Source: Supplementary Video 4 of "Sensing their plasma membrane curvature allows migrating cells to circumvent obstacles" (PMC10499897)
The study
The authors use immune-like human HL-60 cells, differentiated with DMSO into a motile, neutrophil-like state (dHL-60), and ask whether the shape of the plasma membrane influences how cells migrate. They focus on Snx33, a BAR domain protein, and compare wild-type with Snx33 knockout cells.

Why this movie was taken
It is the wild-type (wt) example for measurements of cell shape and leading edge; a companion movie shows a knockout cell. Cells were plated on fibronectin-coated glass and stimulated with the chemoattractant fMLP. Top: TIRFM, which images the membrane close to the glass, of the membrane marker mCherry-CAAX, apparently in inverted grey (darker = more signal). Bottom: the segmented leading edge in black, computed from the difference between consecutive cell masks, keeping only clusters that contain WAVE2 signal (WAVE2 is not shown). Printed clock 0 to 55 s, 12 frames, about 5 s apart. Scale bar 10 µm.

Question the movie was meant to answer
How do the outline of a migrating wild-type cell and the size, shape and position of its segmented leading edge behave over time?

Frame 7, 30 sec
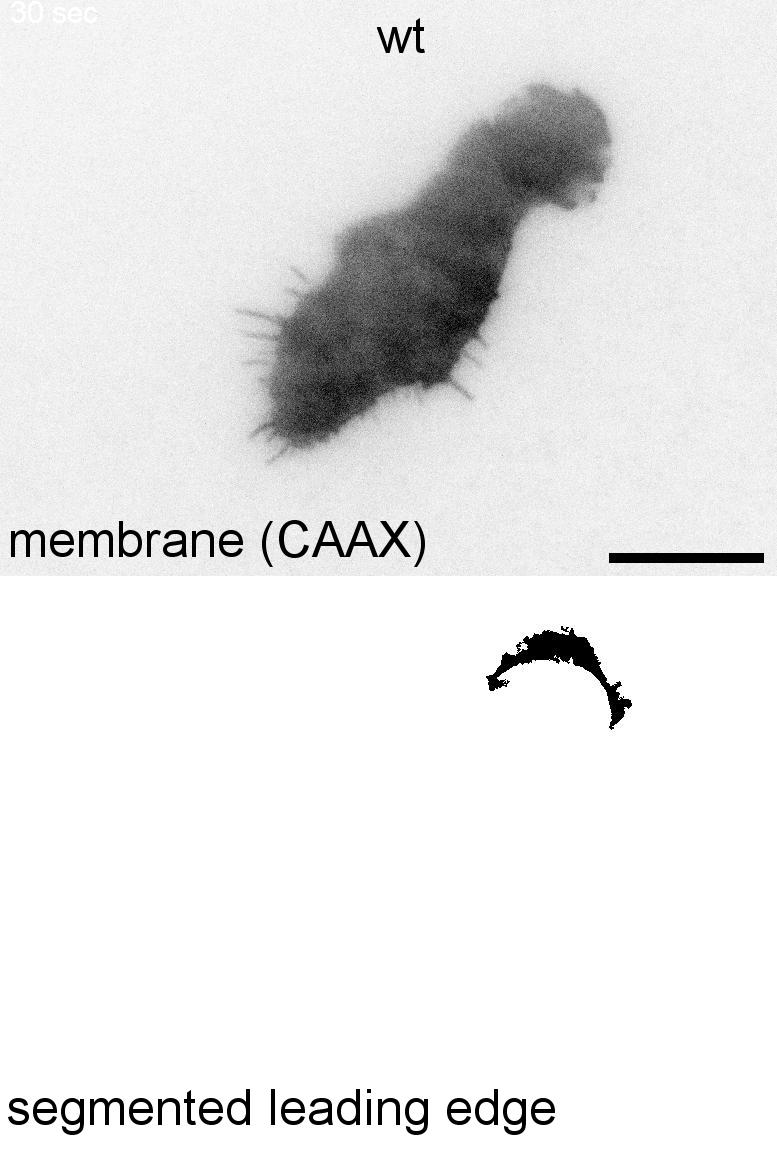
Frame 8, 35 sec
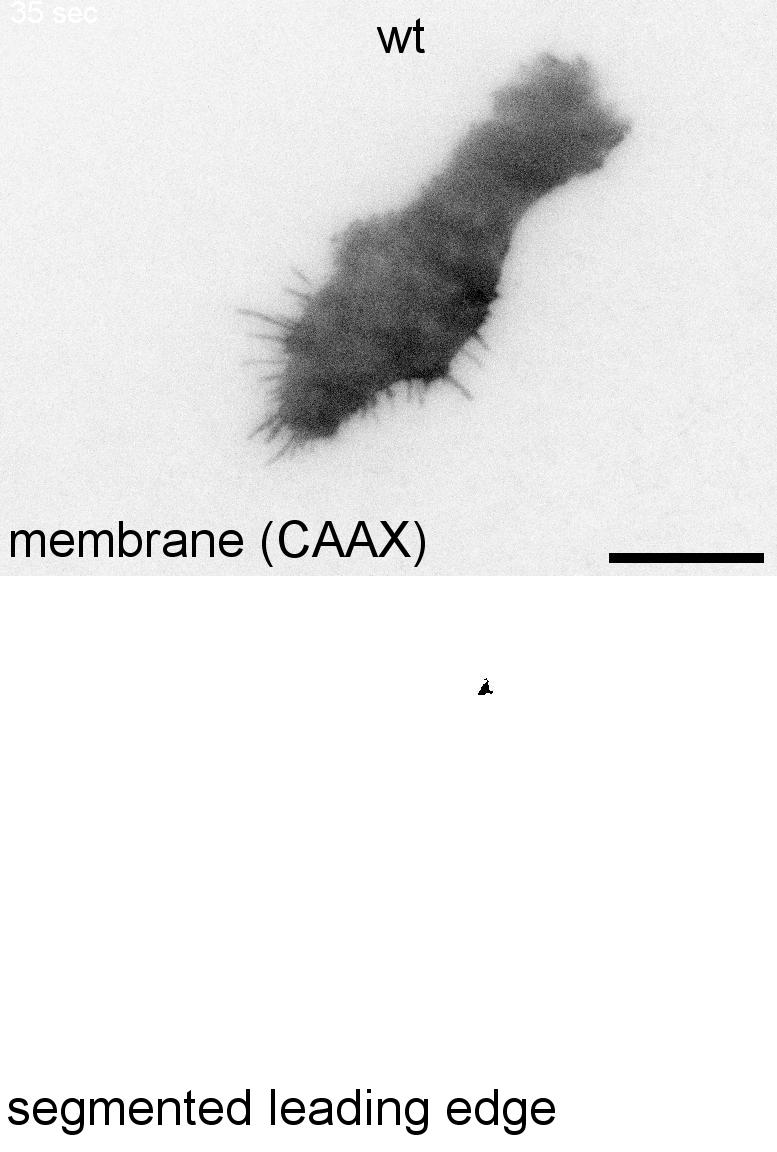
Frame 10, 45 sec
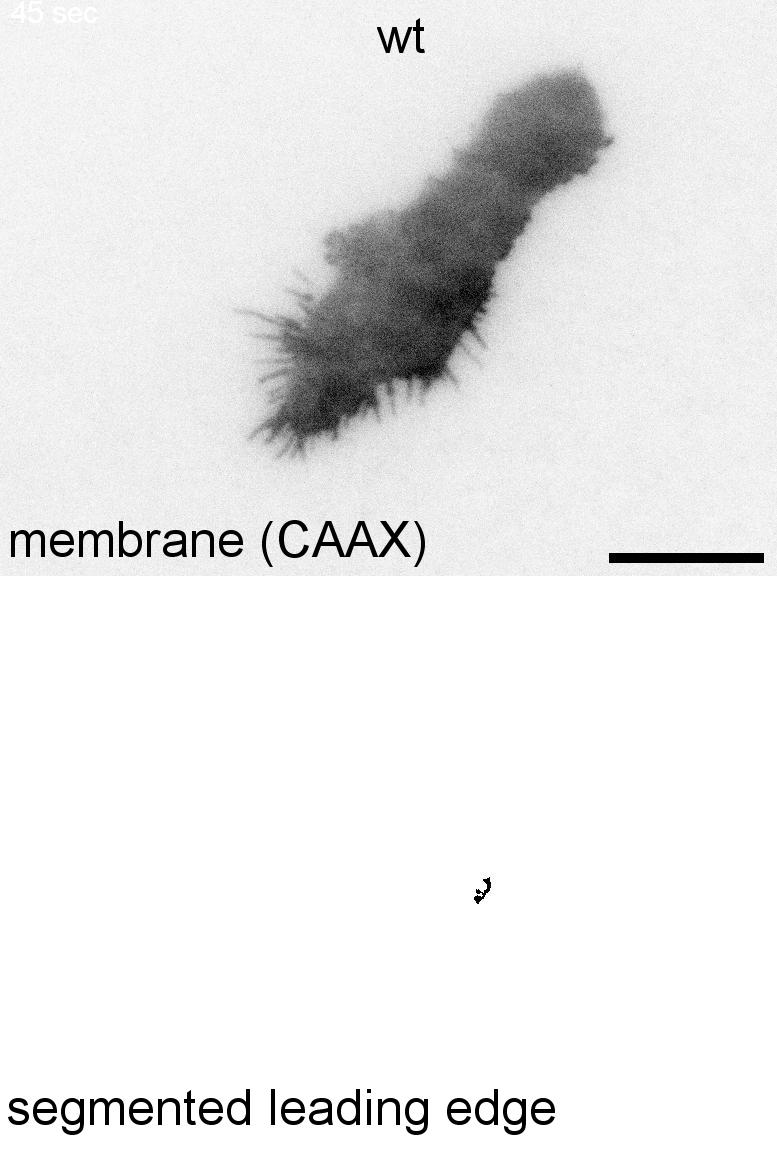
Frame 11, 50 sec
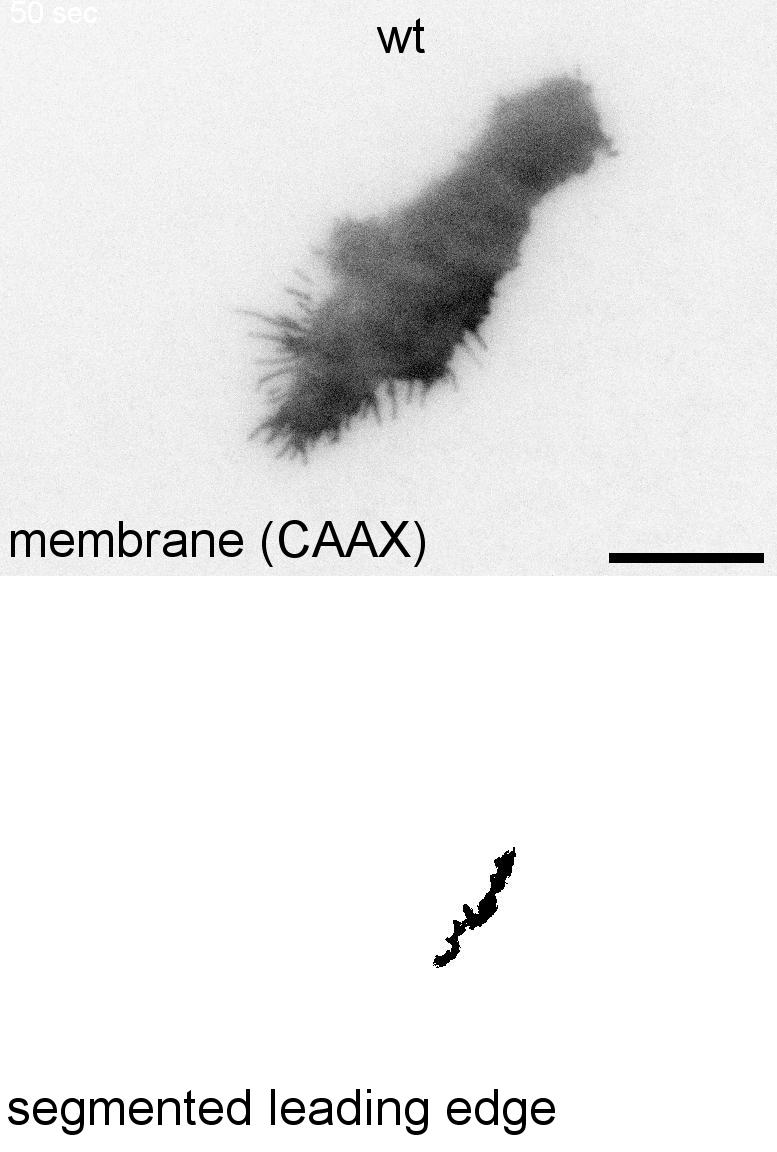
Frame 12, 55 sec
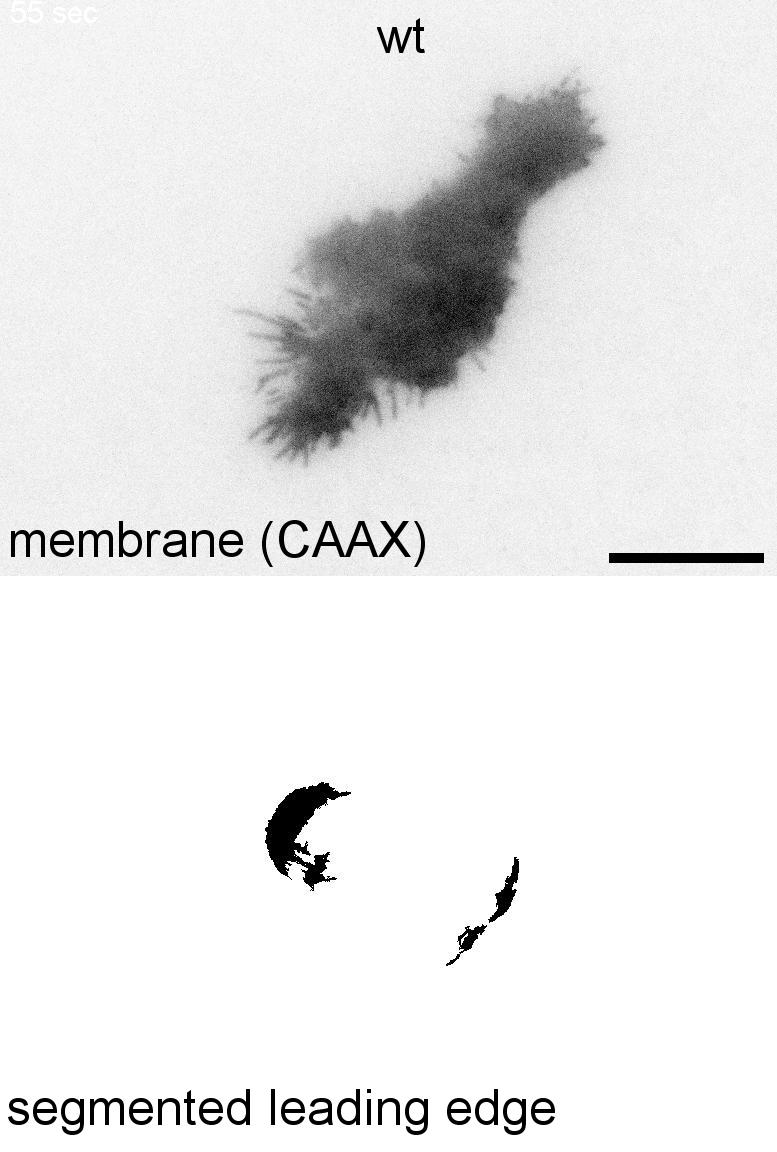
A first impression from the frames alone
Side lobe bulges as rounded bumps before the mask recognises it as a WAVE2-containing edge. Seen: small rounded bumps push out by up to about 1 µm at 45 sec, the lobe becomes angular at 50 sec and a smooth pale sheet by 55 sec. Only then does a thick mask crescent cap it. The 50 sec mask omitted the next gain of about 1.4 µm there. Inference: protrusion may start with little WAVE2, perhaps as a pressure-driven bulge or as membrane released from the shrinking head, and its curved surface may then help recruit WAVE2. That order bears directly on whether membrane shape acts upstream of the leading-edge machinery. The alternatives are a WAVE2 threshold set too high, or lifted membrane settling into TIRF range.

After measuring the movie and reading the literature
Side bulge grows before software labels it active
In one crawling immune-like cell, a bulge on its side grows for three 5-second steps before the software labels it an active edge; the label depends on a filter that misses many faint spots of the actin-promoting protein WAVE2, so the delay does not show that the protein arrives late.

The decisive test cannot be run: the raw WAVE2 channel of this cell is not published. What can be checked is the bulge, and how far the mask can stand in for WAVE2.

The bulge is real, as one event in one cell. The lobe edge was nearly still from 20 to 40 s, then advanced 0.58, 0.66 and 1.43 um in successive 5 s steps, first as two rounded bumps and last as a pale sheet. The mask omits the lobe in all three steps, including 5.3 um2 at 50-55 s. Because the printed mask shows the coming step, the 55 s crescent refers to growth after the last membrane frame.

A late mask need not mean late WAVE2. A cluster is kept only if a segmented WAVE2 pixel falls inside it. In the one other wild-type cell with raw WAVE2, 93 of 373 strong puncta were segmented, and none of 13 at 45 s, although they are visible at the advancing front. Eight of 25 front gains of at least 2 um2 would have been dropped, six of them containing detected puncta. In the test cell two other clusters of about 2 um2 were dropped, and a third of the missing sheet reappears in the next mask, suggesting that the membrane segmentation lagged too.

Measurements against this reading: gains as large as the late lobe were seldom missed, 1 of 11 in Video 6 and no other in the test cell. The knockout cell's segmentation kept 57% of strong puncta. A filter miss is therefore favoured, at about 55%, but a real local shortage of WAVE2 is not excluded.

The lobe is not a fresh outgrowth. The mask covered this flank at 0 and 10 s, and it extended unmasked at 15-20 s before receding. A side pseudopod re-forming there would be ordinary: lateral edges of these cells respond readily to front signals, and their protrusions on fibronectin glass are actin sheets that can be pressed into the TIRF plane. Settling of a raised sheet remains open.

The text and figures examined do not report the event. The nearest precedent is extension preceding Rac by 6-9 s in confined dHL-60 cells. Seen: bulging precedes mask recognition. Untested: whether WAVE2 was absent, whether the bumps are blebs, and whether shape recruits WAVE2. Practical caution: Video 5's mask panel runs one frame ahead after frame 4.

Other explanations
1. Real local shortage of WAVE2 at onset, including a bleb-like or membrane-release start with shape then recruiting WAVE2: about 20% for a shortage of any cause, about 10% for the full shape-first mechanism. For: rounded bumps, pale sheet, mask absent for 3 of 3 steps, and the only cluster of 5 um2 or more dropped in this cell. Against: the mask is a weak proxy; the first two gains are only about 1 um2; the corner passed the WAVE2 filter at 0 and 10 s; PMC5614560 describes dHL-60 protrusions on fibronectin glass as actin sheets unlike blebs.
2. Raised lamella settling into TIRF range: about 20%, may combine with the best explanation. For: pale sheet; PMC5614560 interprets TIRF WAVE arcs as sheet edges pressed into the TIRF plane. Measured: haze over the future sheet was 23, 25, 28 at 40, 45, 50 s and 67 at 55 s; at 50 s it was 28 against 18 at matched distance elsewhere. The excess is small and could be blur or fibres, so this neither shows nor excludes settling.
3. Panel misregistration: excluded for the steps whose mask matches (10 of 11), open for the final crescent. In Video 5 the mask panel runs one frame ahead after frame 4; a similar slip at the end of Video 4 would place the crescent later than 60 s.

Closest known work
Nearest, opened: PMC6805013. In confined dHL-60 cells bleb-based extension slightly precedes Rac activity (6 s; similar in wild type, 9 s). Same: cell line, edge moves before a front signal, similar lag. Differs: confinement, Rac biosensor, cross-correlation; unconfined cells needed WAVE. What would be left as new is the same order for WAVE2 in an unconfined cell, and that is not shown here.
PMC8185649 (opened, passages): WAVE complex at saddle curvature in dHL-60, with shape-actin feedback proposed. Same idea; no side-lobe onset order in the passages read.
PMC5614560 (opened, passages): dHL-60 protrusions on fibronectin glass are actin sheets; WAVE arcs are sheets pressed to glass.
PMC10553818 (opened, passages): lateral edges of migrating dHL-60 are especially responsive to PI3K input.
PMC5800805, PMC2668753 (search results only): WASP-family proteins in pseudopods and blebs; ordered pseudopod extension.

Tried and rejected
First Video 6 run gave near-zero segmentation hits because caption text spoiled panel registration; redone at offset 528,0 and the first counts discarded. Haze as proof of settling: excess too small. Clean knockout comparison in Video 5: set aside, its mask panel slips by one frame after frame 4. Video 7 cell outlines grew implausibly (243 to 629 um2), so only puncta counts were used. Video 10 has no membrane mask and was only viewed.

